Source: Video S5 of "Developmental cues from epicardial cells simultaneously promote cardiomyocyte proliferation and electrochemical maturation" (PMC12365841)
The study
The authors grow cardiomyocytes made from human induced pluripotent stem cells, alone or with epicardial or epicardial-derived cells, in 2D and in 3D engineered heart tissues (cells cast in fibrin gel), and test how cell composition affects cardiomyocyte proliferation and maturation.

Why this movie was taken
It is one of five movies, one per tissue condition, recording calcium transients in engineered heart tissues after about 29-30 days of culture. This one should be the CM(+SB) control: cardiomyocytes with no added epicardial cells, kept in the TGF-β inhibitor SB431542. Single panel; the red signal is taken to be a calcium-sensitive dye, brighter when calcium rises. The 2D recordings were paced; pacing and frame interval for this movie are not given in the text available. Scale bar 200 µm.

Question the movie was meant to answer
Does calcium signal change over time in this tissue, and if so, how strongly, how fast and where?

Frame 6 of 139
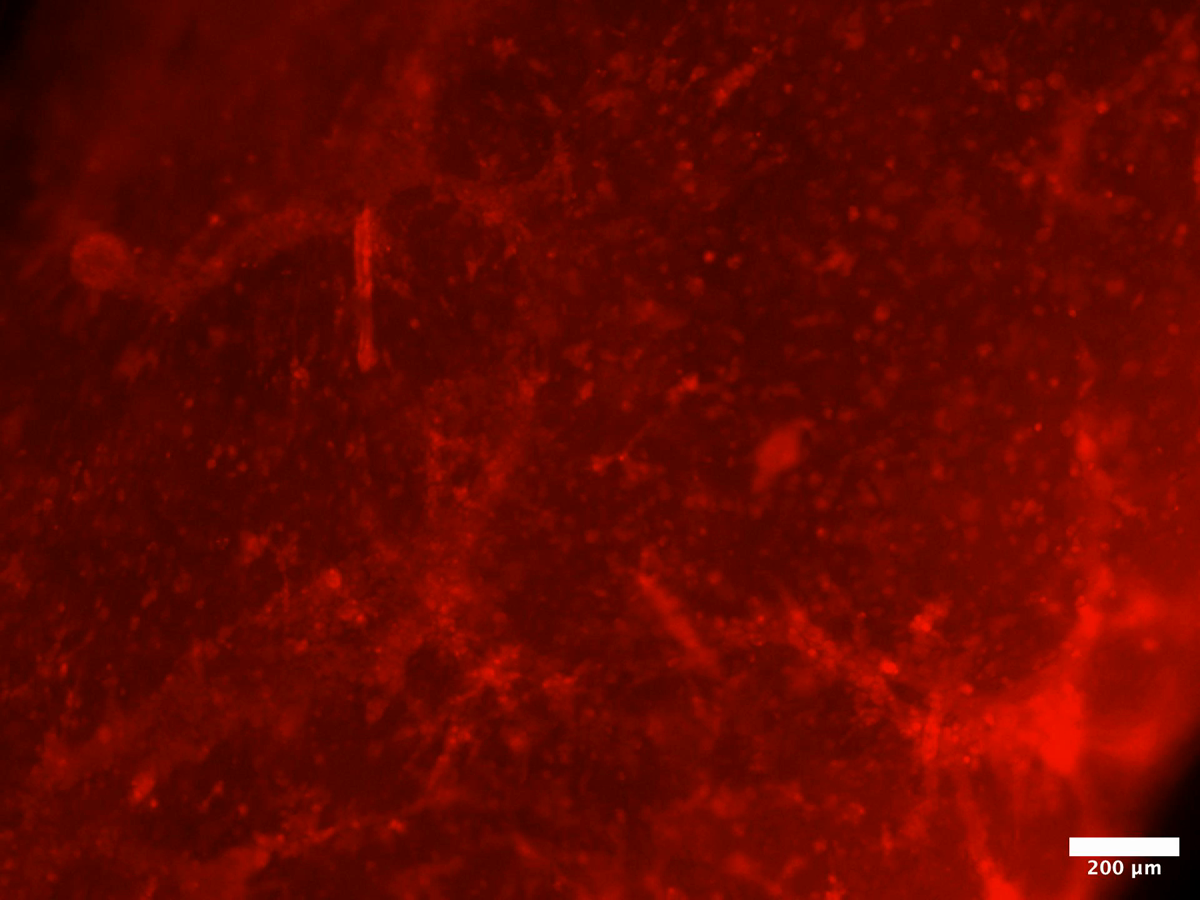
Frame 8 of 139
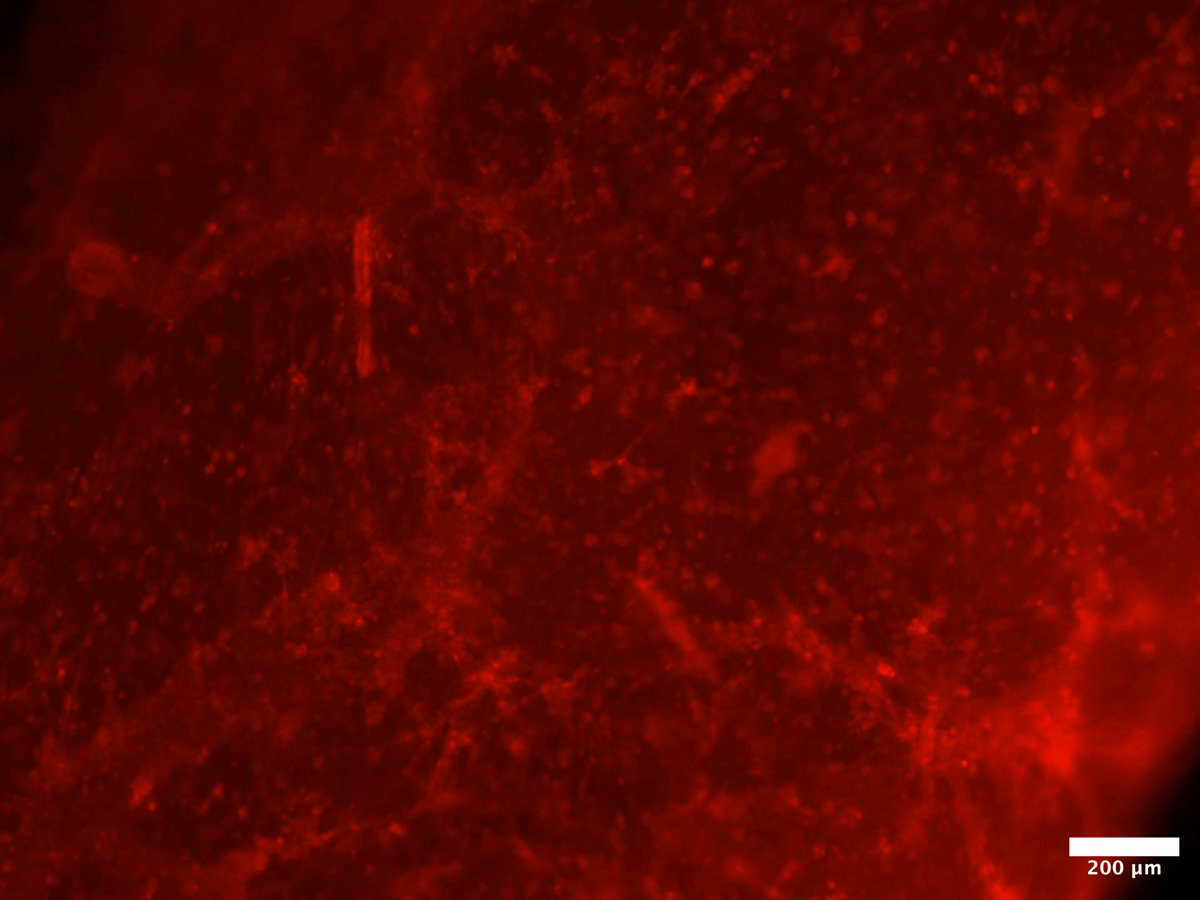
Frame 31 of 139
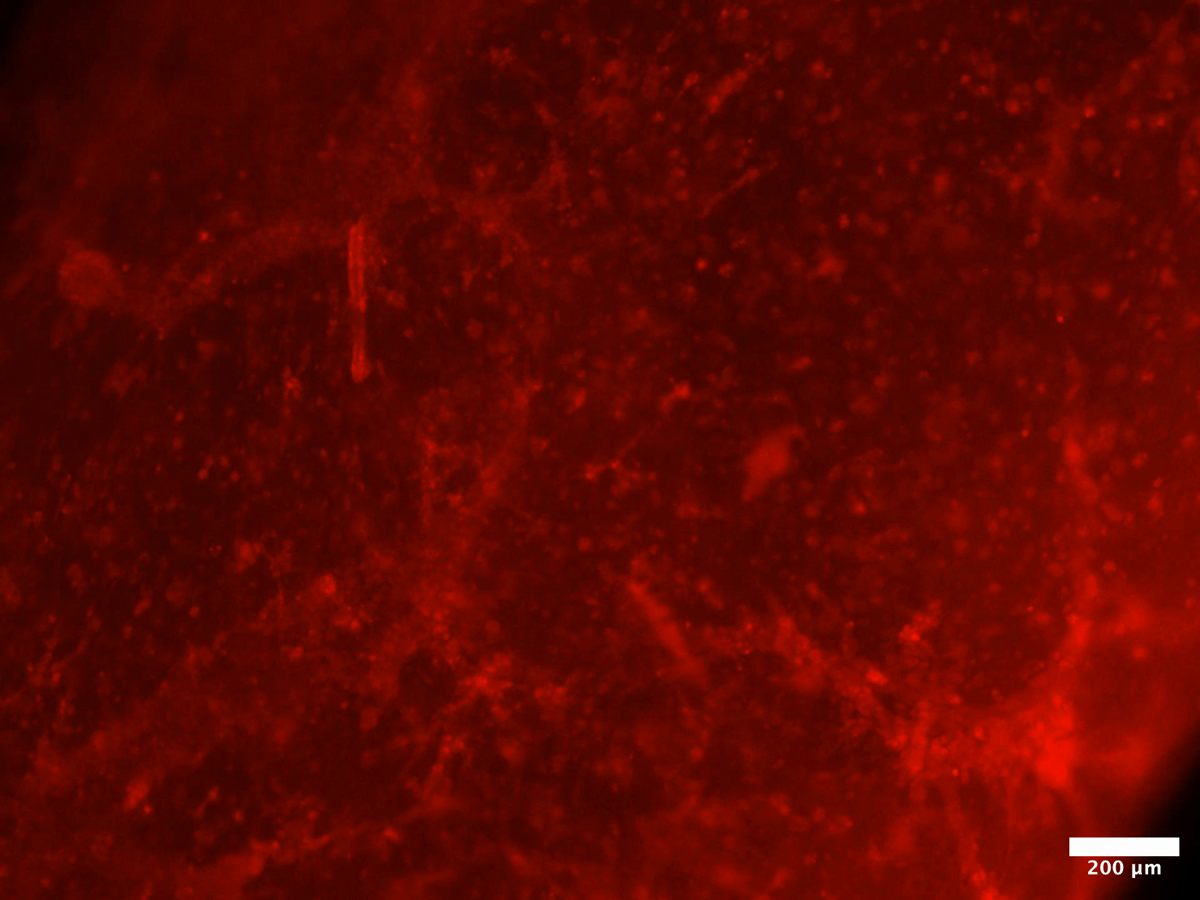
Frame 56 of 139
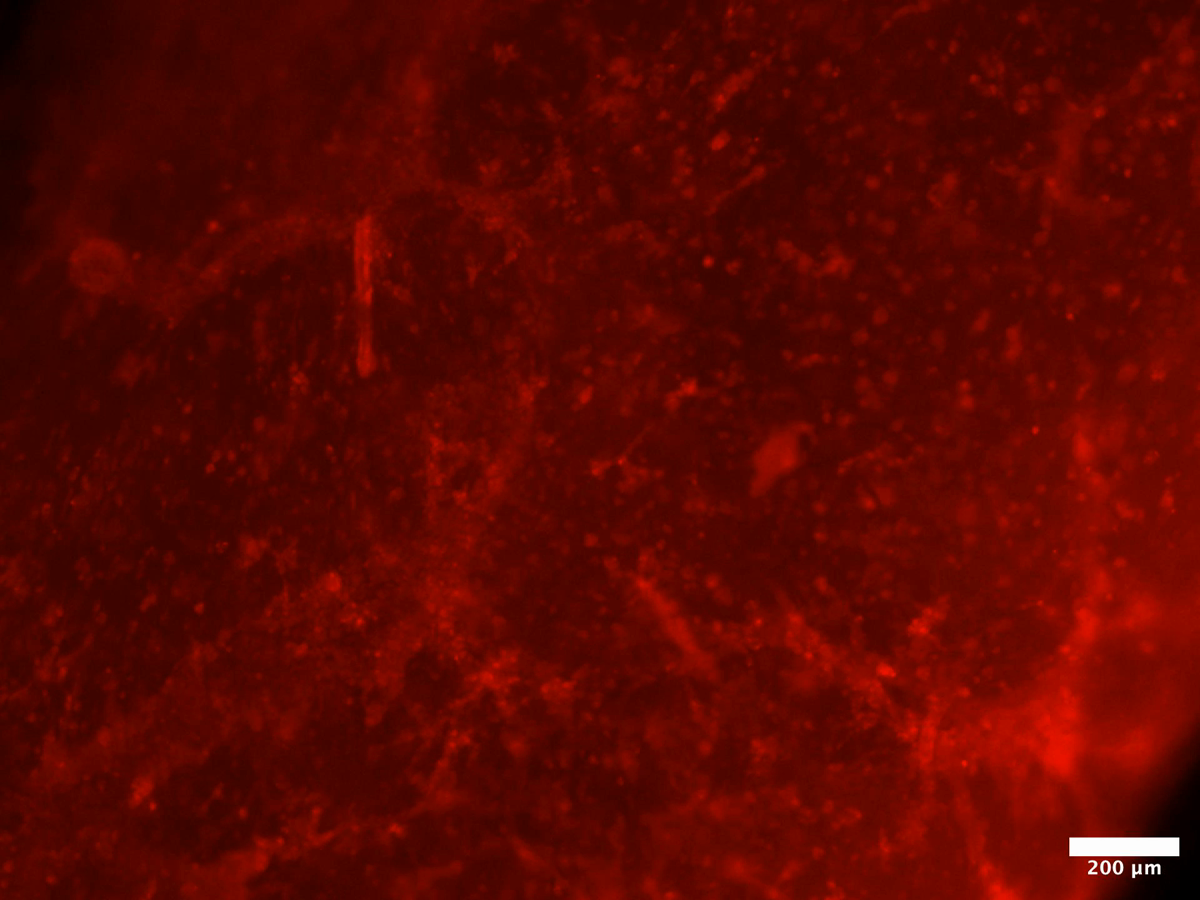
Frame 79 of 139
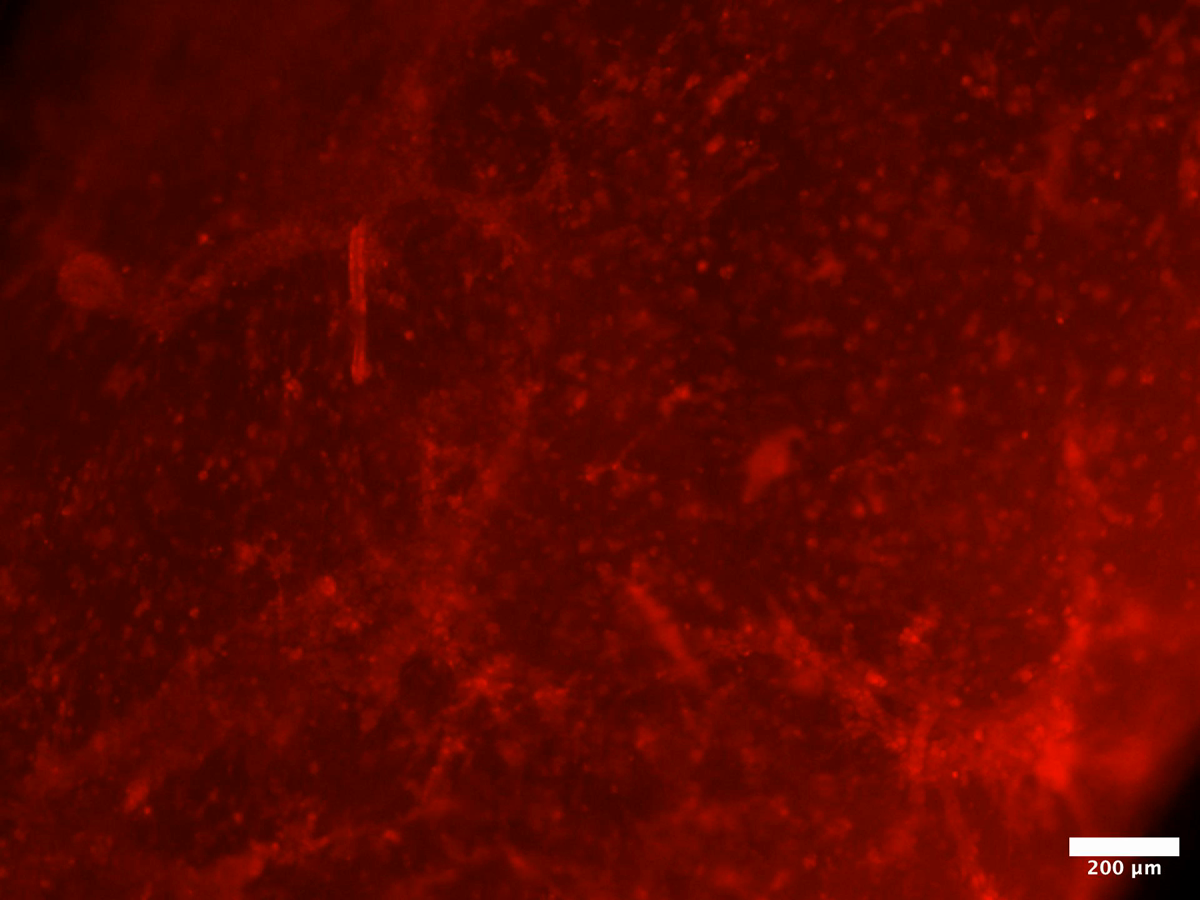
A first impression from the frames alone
The middle is stretched while the margins shorten. Seen and measured in the notes: the two margins compact by roughly 5-10% in area at each beat while the middle stretches by 1-3%, and relative calcium gain is lowest in the middle (about 16%, against 25% in the band and 37% at the upper-left margin). Inference: interior cells may be too weak or too few to resist the margins, much as weak muscle segments are stretched by stronger neighbours. Poor oxygen or nutrient supply in the core, or cell loss there, could create this pattern over a month of culture. Repeated stretch could itself change cell maturation. Out-of-plane motion could mimic part of the strain.

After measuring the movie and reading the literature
Heart-tissue edges shorten while the middle stretches
In one lab-grown tissue, probably made only of human heart muscle cells, two opposite edge regions shrink by about 4% in area at each beat while the middle is pulled about 1% longer, probably because patches of working muscle stretch weaker gel between them.

Three needed tests could not be run here: three-dimensional strain, a map of live myocytes in this tissue, and local force. The movement is therefore seen; its cause is inferred.

At each paced beat, two opposite parts of this tissue shorten and the region between them lengthens. In 10 of 10 beats the upper-left region lost area (mean 4.1%), the dense band lost 3.9%, and the middle gained 1.3%. Comparing relaxed frames gave almost nothing, and a second method and an artificial warp agreed. Across the whole field, 9 of 20 tiles stretched on average and 6 of 20 did so in all four beats tested, against 0 of 20 in the null. So the stretch is real but covers a third to a half of the field; the lower-left does not stretch, and the first reader's margin values are somewhat high. The middle lengthens along one axis only, which magnification would not produce. Tilt remains possible, mostly in the blurred upper-left.

The best reading is that patches with more working muscle pull on weaker gel. The paper's sections show cardiomyocyte-only tissue as separate cell patches in empty gel (Fig S9), and tissue kept in SB gave no measurable force (Fig 7N). Of 244 interior spots, the median brightens only 3.4% above its surroundings while the diffuse light rises 15%. Against this, spots in the shortening band are just as unresponsive, and tissues with epicardial cells also show clumps and gaps (Fig S6).

The calcium argument is weak. Gain is lowest in the middle (14%, against 25% and 30%), but compacting tissue also brightens; correcting for this cuts the correlation from -0.60 to -0.20. Oxygen lack and effects on maturation are untested.

A second movie, mmc5, assigned to cardiomyocytes alone, shows beat-consistent stretch in 10 of 19 tiles. The three movies assigned to epicardial-cell tissues show 0 of 13, 0 of 20 and 0 of 19. With one tissue each, different fields, and one movie that barely moves, this is only a lead.

The paper does not report regional strain. The principle is known: a laser-killed zone in cardiac microtissue is stretched by its neighbours (PMC9662801), as is a cryowound (PMC11888419). What is left as new is the same behaviour in one or two tissues without deliberate injury. Whole-tissue strain maps from several tissues per condition, paired with troponin maps, would settle it.

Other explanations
1. Geometry: similar muscle everywhere, with stronger shortening at free or thick edges, so the middle loses the tug-of-war. About 20%. For: both stretched fields are near an end or corner, and the middle has a calcium transient. Against: nothing decisive without a myocyte map.
2. Out-of-plane motion, tilt or magnification as the main cause: about 12%. For: a single focal plane and a blurred upper-left sheet. Against: the stretch is along one axis, which magnification alone would not give; interior sharpness falls only from 5.09 to 4.66 in step with the brightness rise. Not excluded for the upper-left.
3. Tracking error from brightness change: under 3%. Against: nulls and synthetic warp.
Separate, and compatible with the above:
4. The calcium-gain difference is mostly compaction, thickness and out-of-focus light, with no true difference in calcium handling: about 50%. For: rho falls from -0.60 to -0.20; Rhod-2 is single-wavelength. Against: band and upper-left stay above the middle after a 2-5% correction.
5. A hypoxic or starved core as the reason the middle is weak: 15%. Untested. Against: CM sections show patches, not a living rim around a dead core.

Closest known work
Nearest: PMC9662801 (opened): in iPSC cardiac microtissues a laser-killed centre goes from -1.4% to +0.6% strain and is stretched by surrounding contraction. Same: opposite-signed strain of similar size, weak zone stretched by active tissue. Differs: deliberate injury, cause known, strain along one axis.
PMC11888419 (opened): a cryowounded zone in rat engineered tissue is stretched while the remote zone contracts; unwounded controls contract throughout. Differs: injury, rat cells with fibroblasts.
PMC10965069 (opened): full-field strain in hiPSC microbundles; uneven contraction is consistently found, and averaging extension with compression is warned against. Differs: a tool paper, other tissue formats.
PMC13492994 (opening only) and PMC13387363 (opening only): heterogeneity metrics; co-culture tissues.
Left as new: interior stretch without deliberate injury in one fibrin tissue, probably CM(+SB), and in a second, probably CM. The search covered a limited set of papers.

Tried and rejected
Calcium trough as the relaxed state: the upper-left is still changing, so strain looked smaller. Fixed-lag tile map: missed peak contraction in the main movie (4/20 tiles stretched); repeated with measured peak frames (9/20). Low calcium gain as proof of weak interior cells: mostly lost after compaction correction. Spot gain as a test of stretched against shortening regions: the band's spots are also unresponsive. Contrast ratio as background-free gain: too dependent on focus. Magnification change: stretch is along one axis. Living rim and dead core: not what Fig S9 shows.

